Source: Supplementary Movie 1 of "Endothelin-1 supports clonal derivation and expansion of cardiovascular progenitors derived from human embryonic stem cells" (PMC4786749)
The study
The authors derive ISL1+ second heart field cardiovascular progenitors from human embryonic stem cell reporter lines (H9G1, ISL1-Cre knock-in with GFP; HUES3, ISL1-RFP), culture them with the proteins endothelin-1 and/or WNT3A, and test how they grow and what they can become in the dish and in mice.

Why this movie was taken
It belongs to the in vitro differentiation tests. It films living cells derived from a single progenitor colony maintained in the presence of endothelin-1, then taken through a published cardiomyocyte differentiation protocol. Single panel, no untreated comparison. The image is green throughout; the paper does not say whether this is GFP fluorescence or tinted transmitted light, nor which line was filmed. No clock or frame interval is given, and many frames are exact repeats (about 376 distinct of 1639). The printed scale bar is 50 µm in the first frame and 100 µm in the last, at the same magnification.

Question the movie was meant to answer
Do the cells in this culture move or change shape over time, and if so where and in what pattern?

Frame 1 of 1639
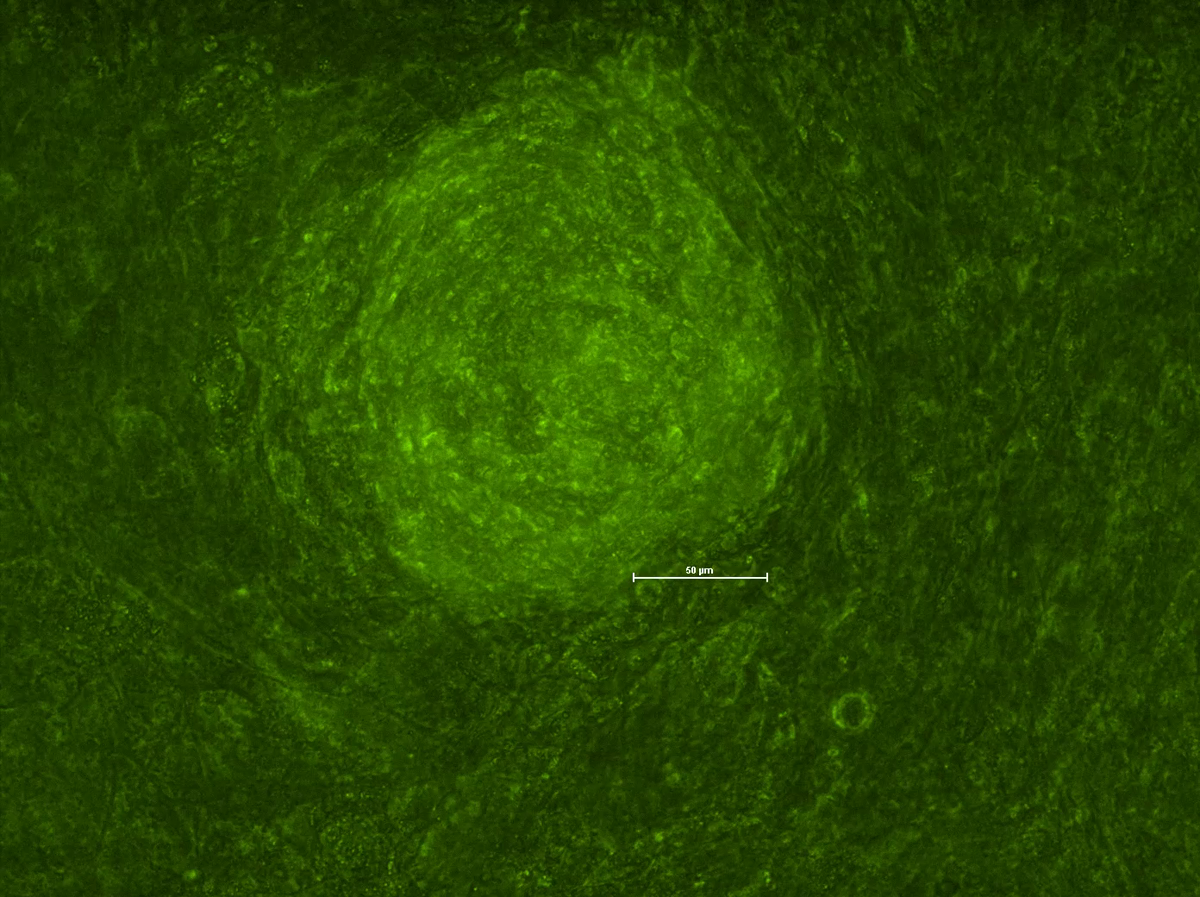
The culture descends from one ISL1+ second heart field progenitor colony, expanded with endothelin-1 and then pushed toward cardiomyocytes. In the heart, such progenitors give rise to cardiomyocytes, smooth muscle and endothelium, so this dish may hold a mixture. Here the cells have built a compact, rounded mound within a confluent sheet. Elongated cells or fibres curve concentrically around its rim, which suggests that the cells packed together and aligned under shared tension, while the sheet beyond is flatter and less ordered. The mound is brighter, but that may only reflect its thickness or the optics, so it cannot be read as ISL1 expression. It spans roughly three and a half to four lengths of the 50 µm bar, about 170–200 µm.

If functional cardiomyocytes have formed, each action potential should admit calcium, trigger further release from internal stores and shorten the sarcomeres; gap junctions would spread the excitation, so coupled cells would pull together and relax repeatedly. Crawling cells would instead drift and exchange neighbours. The movie tests which, if either, occurs. This single frame shows organised tissue but neither sarcomeres nor motion, so it gives no evidence yet of beating or of cardiomyocyte identity.

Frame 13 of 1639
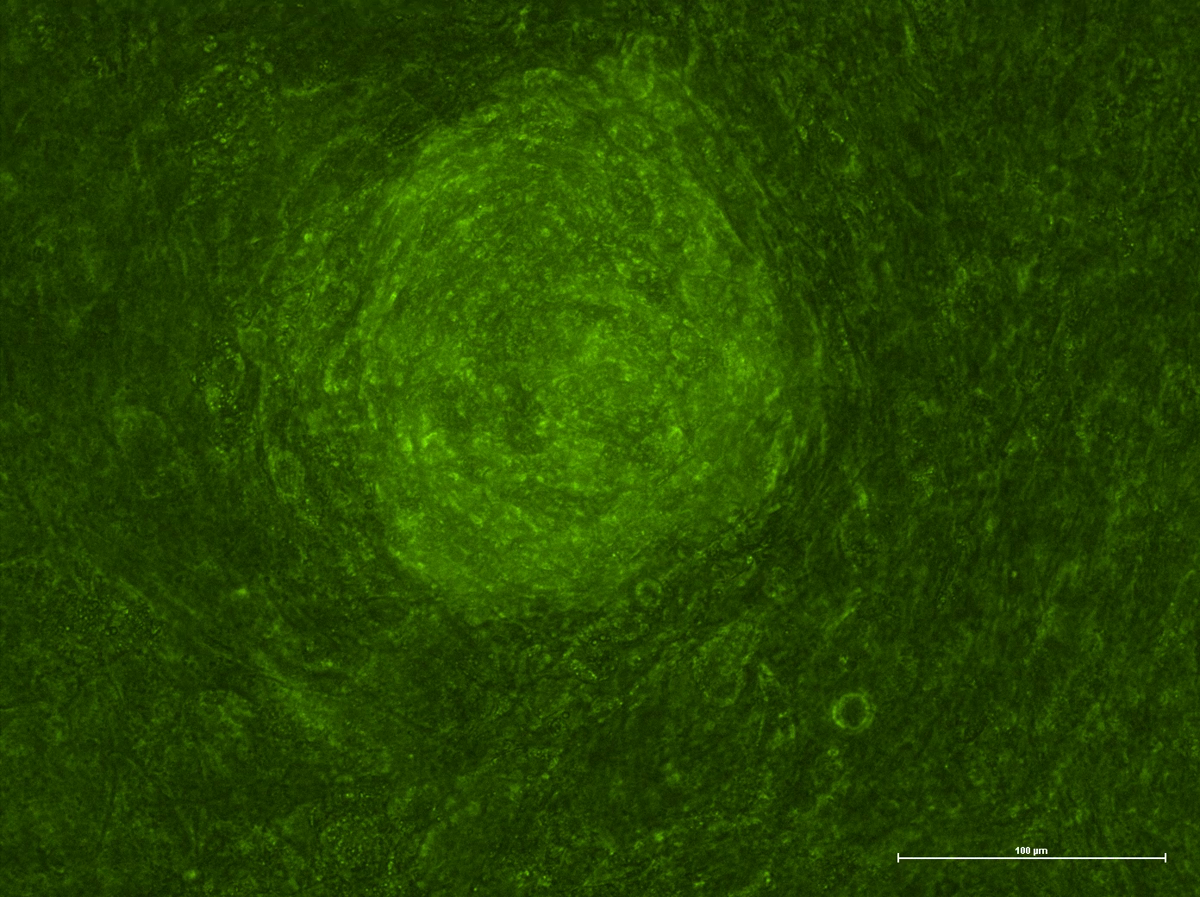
The mound is already relaxing. Over this short stretch the cells along the side of the mound facing the marginal ring-shaped body slide outward, away from the centre, by about 0.2 µm, while cells at the opposite margin slide outward the other way. The tissue is therefore lengthening on both sides at once, and the open sheet stays put, so the whole dish is not drifting. The likely reading is the tail of a contraction that began before filming: in a cardiomyocyte, calcium is pumped back into its stores and out of the cell, cross-bridges detach, and stretched matrix and neighbours pull the tissue back out.

No cells change neighbours, so this is reversible deformation and not crawling. One partial relaxation does not yet establish a rhythm, and any contractile cell, including smooth muscle, could produce it. The central cleft and the bright granular cells beside it ride with the tissue around them.

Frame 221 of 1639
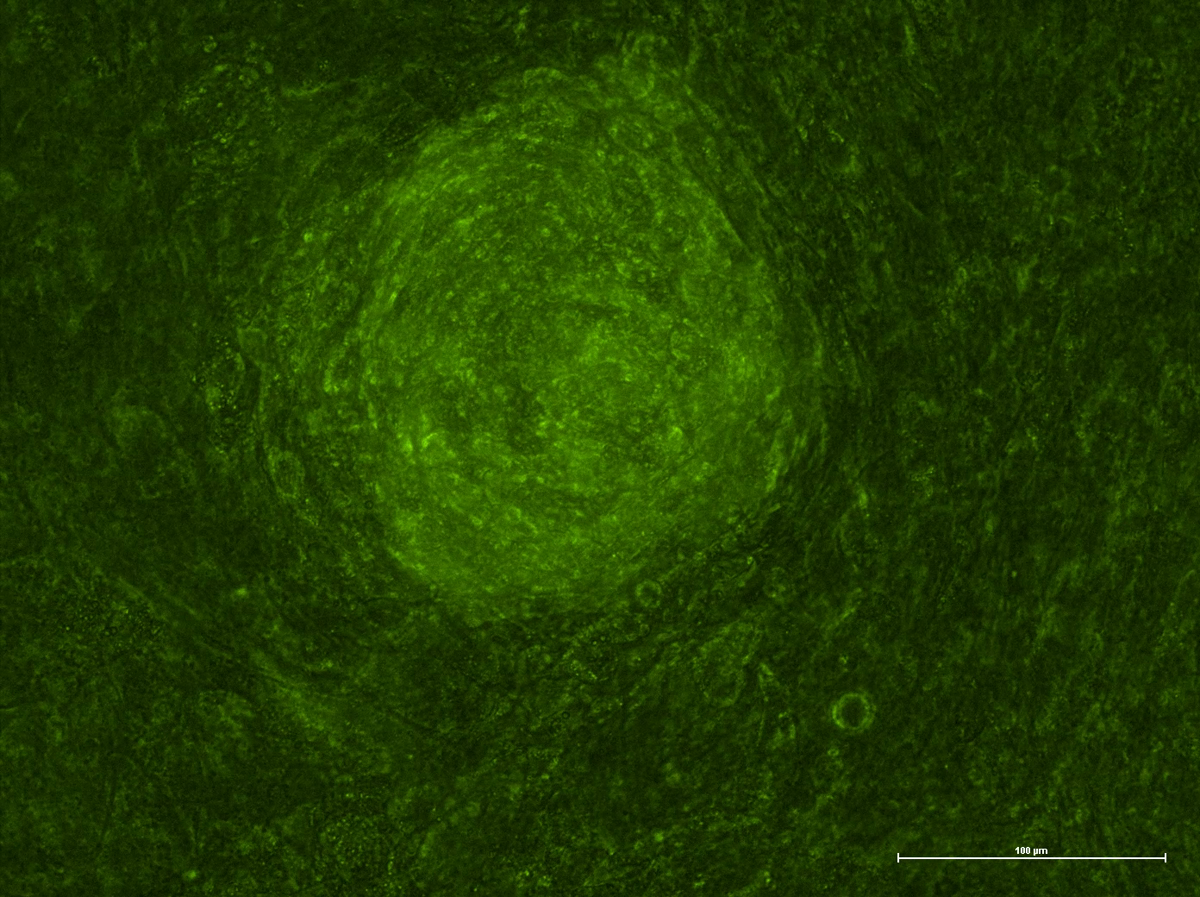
The mound beats. It finishes relaxing by about frame 60, rests, then shortens abruptly from near frame 111, is shortest at about frames 145–165, and has relaxed by some four-fifths at the end of this stretch. Cells on the side near the marginal ring-shaped body are pulled inward by about 1.4 µm, and cells at the opposite margin and along the adjoining flank move inward by about 1 µm, so two sides of the mound converge toward its middle. The remaining side hardly moves.

Opposite margins pulling together at the same moment suggests contractile cells excited by a shared trigger, probably through gap junctions. Together with the return to the starting shape, this favours cardiomyocyte contraction over crawling, although phasic smooth muscle could look similar and no marker here separates them.

Mound and sheet lose a similar amount of brightness in a smooth decline, which fits a fading uniform background or an exposure change better than a calcium or ISL1 signal.

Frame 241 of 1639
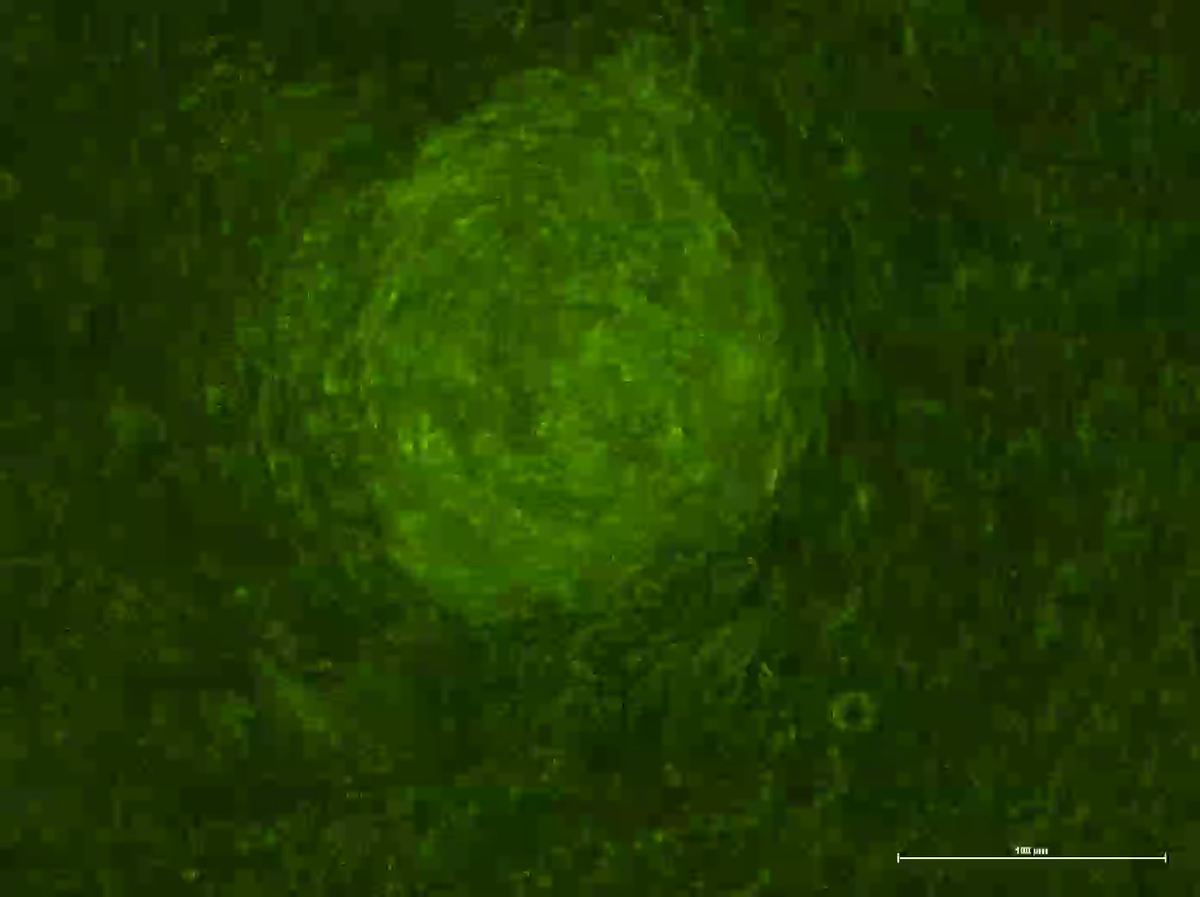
The mound completes the slow last part of its relaxation. From about a fifth of the full contraction it lengthens by a further tenth or so, roughly 0.1 µm at the margin that moves most, and no new shortening starts. Such a slow tail is expected when calcium is nearly cleared and the remaining recoil depends on the elastic pull of matrix and passive neighbours, although nothing here reports calcium directly. The cells return toward the positions they held before the beat, with no neighbour exchange.

The sudden loss of cell outlines at the end comes from video compression, since it affects mound, sheet and scale-bar label together. It does not show fibres dissolving, cells rounding up or a reporter switching off.

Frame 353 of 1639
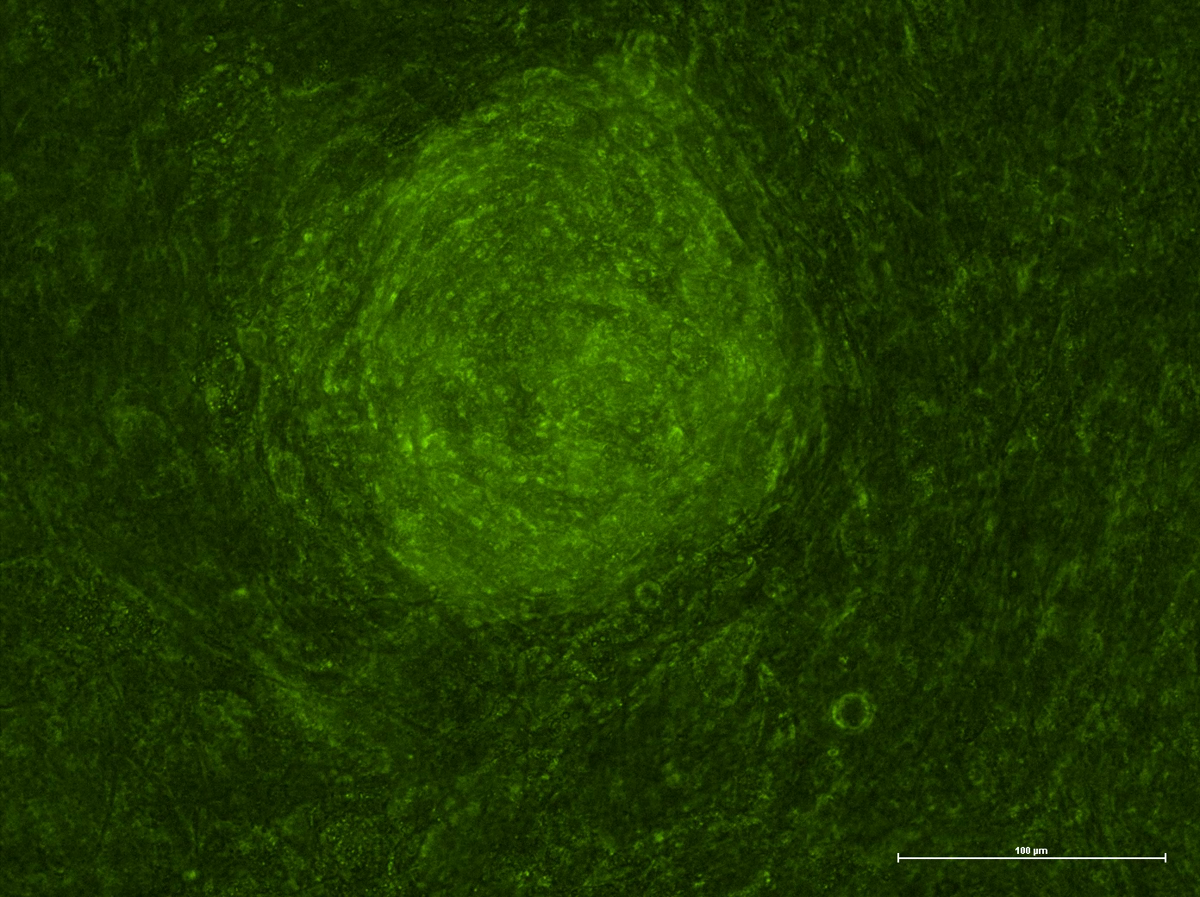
The mound settles to its resting length and stays there, in a long pause between beats. The last of the relaxation, barely 0.2 µm at the most mobile margin, fades out over this stretch, and no new shortening follows. If these are spontaneously active cardiomyocytes, their pacemaker-like cells are probably drifting back toward threshold during this pause, but the movie carries no voltage or calcium signal to show it.

The elongated cells flanking the mound still run tangentially past the rim, and neither they nor the rim cells circulate around it. The concentric pattern is settled architecture that deforms with a beat and springs back, probably held by cell junctions, matrix adhesions and steady tension. A long quiet phase after a complete beat is what rhythmic muscle should show; cells that crawl would keep moving.

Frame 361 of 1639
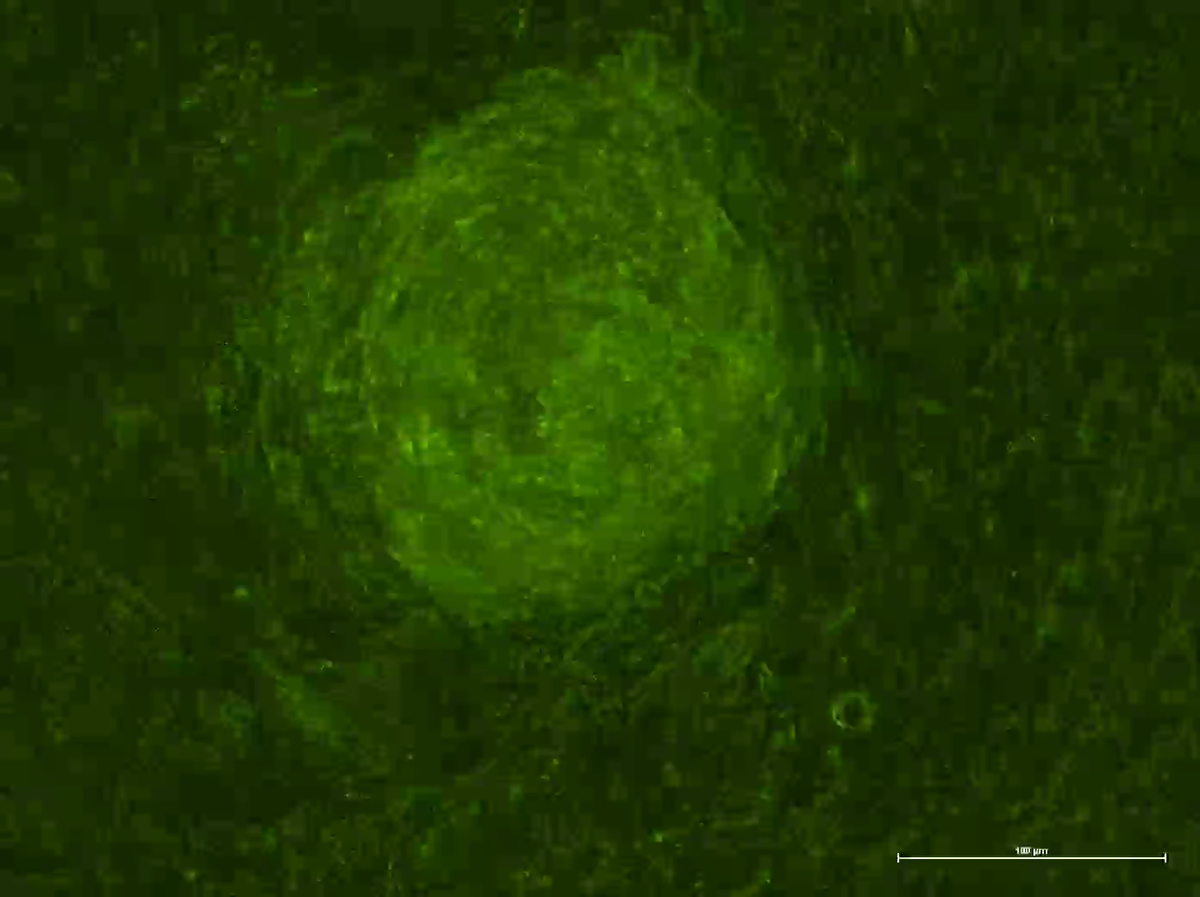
The mound stays at its resting length through this very short stretch: neither margin moves inward, and the rounded body in the nearby sheet is equally still. The pause since the last beat therefore continues. Junctions and matrix adhesions probably balance the resting tension while any cardiomyocytes are between excitations.

Cell outlines blur again at the end, in mound, sheet and scale-bar label together, which is compression. This loss of texture must not be mistaken for a heartbeat: in the beat seen earlier, opposite margins moved toward each other and returned, whereas here detail is lost without displacement.

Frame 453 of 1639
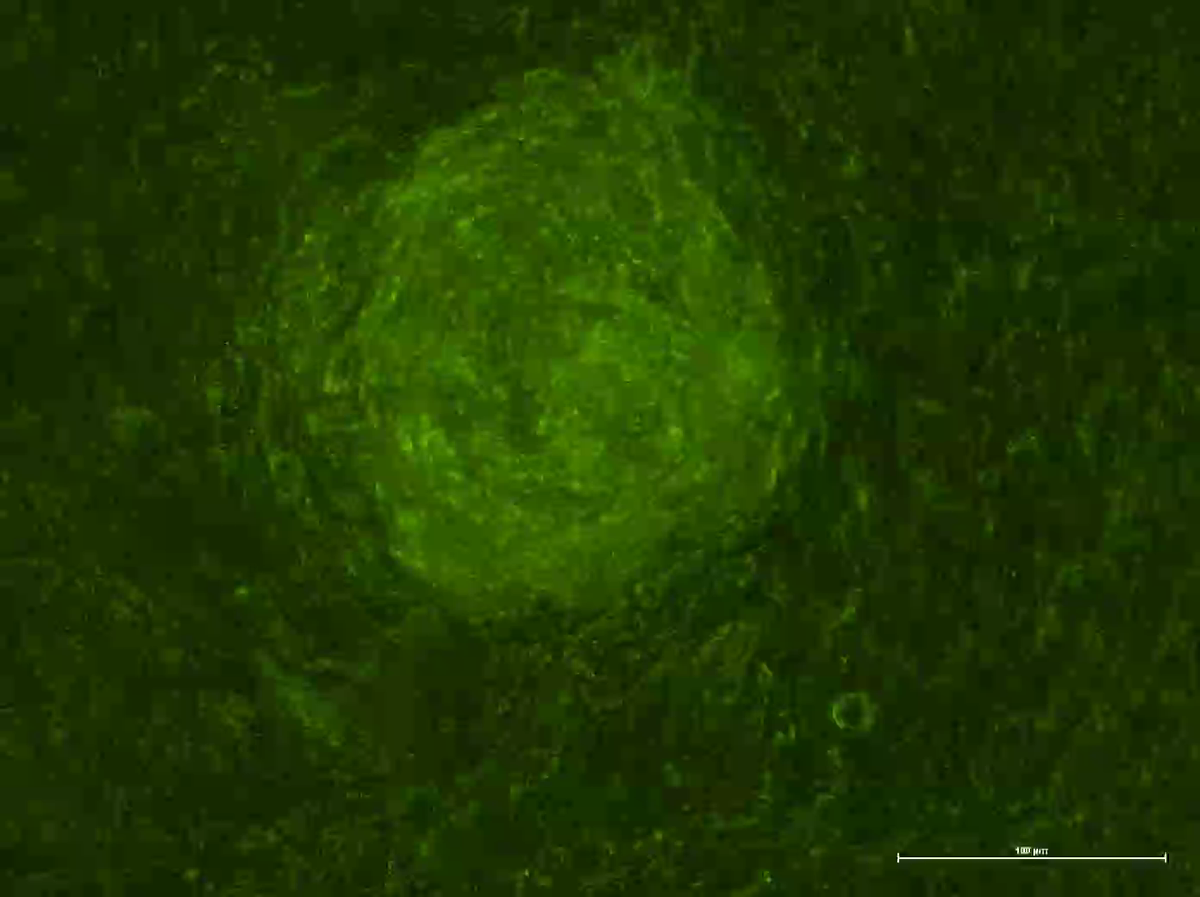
After the long pause the mound beats again. Shortening starts near frame 385, about 275 frames after the previous onset, and is greatest near frame 433; by the end the tissue has just begun to relax. The pattern repeats the first beat: the margin beside the small ring-shaped body is pulled inward by about 1.4 µm, the ring itself by about 0.8 µm, and the opposite margin and adjoining flank by about 1 µm toward the middle. The ring-shaped body farther out in the sheet does not move, so the dish is not shifting.

A second, near-identical contraction makes a chance tug or a disturbance of the dish unlikely. Repeated, reversible shortening with the same geometry points to a fixed population of coupled contractile cells, most plausibly cardiomyocytes given the protocol, though the motion alone does not identify them. The blur at the end is compression and does not hide the direction of movement.

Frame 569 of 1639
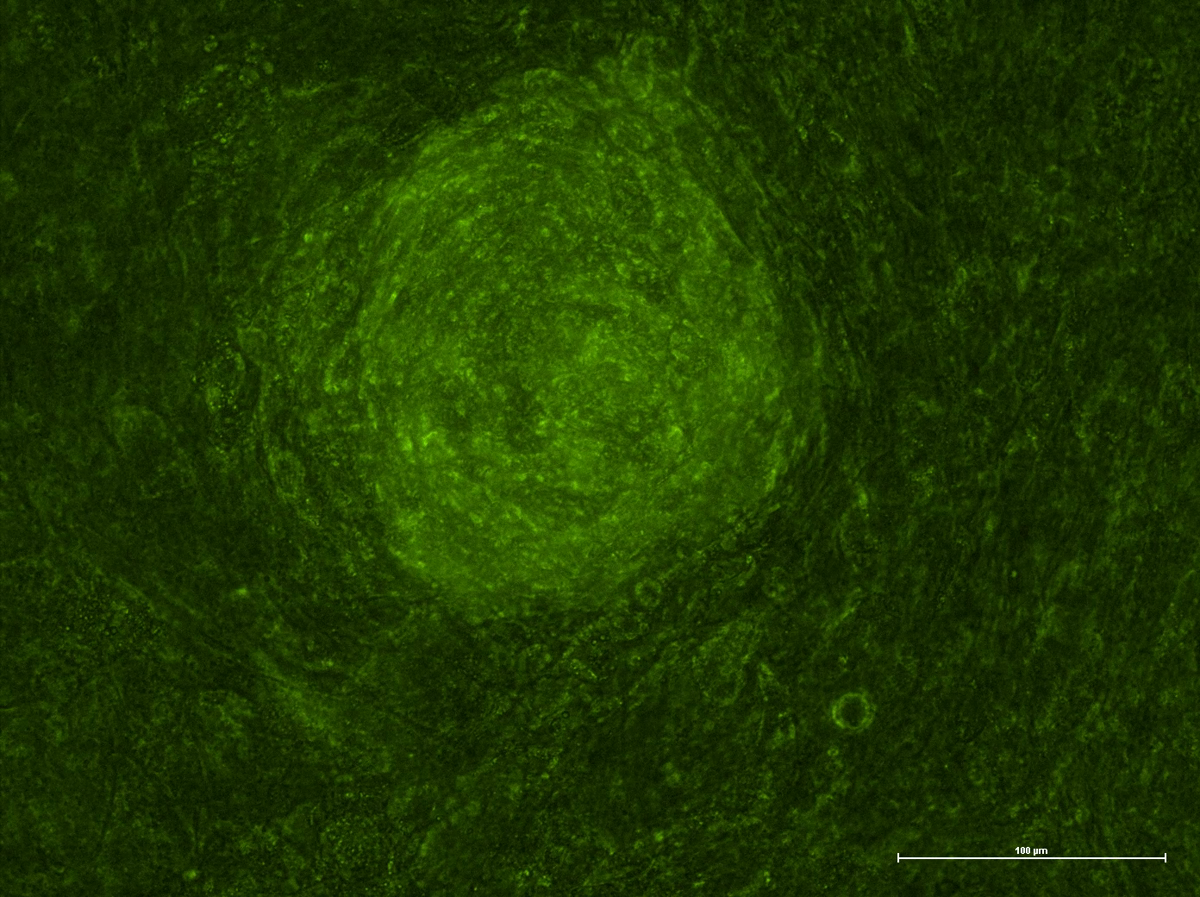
The mound relaxes, rests only briefly, and starts a third beat. Relaxation is nearly complete by about frame 525; shortening begins again near frame 548, only about 160 frames after the last onset, and is some 70% complete at the end. The rhythm is therefore irregular.

The beat also shows where the force arises. While the mound's own area shrinks by about 1%, the band of sheet just outside it expands slightly, by about 0.4%. Cells inside the mound are therefore probably the ones shortening, and the elongated cells leading away from it are stretched passively through their junctions and adhesions. The pull fades with distance, from about 0.8 µm some 30–40 µm beyond the margin to almost nothing in the far sheet. Such tethering to non-contractile neighbours would load the cardiomyocytes and limit how far they can shorten.

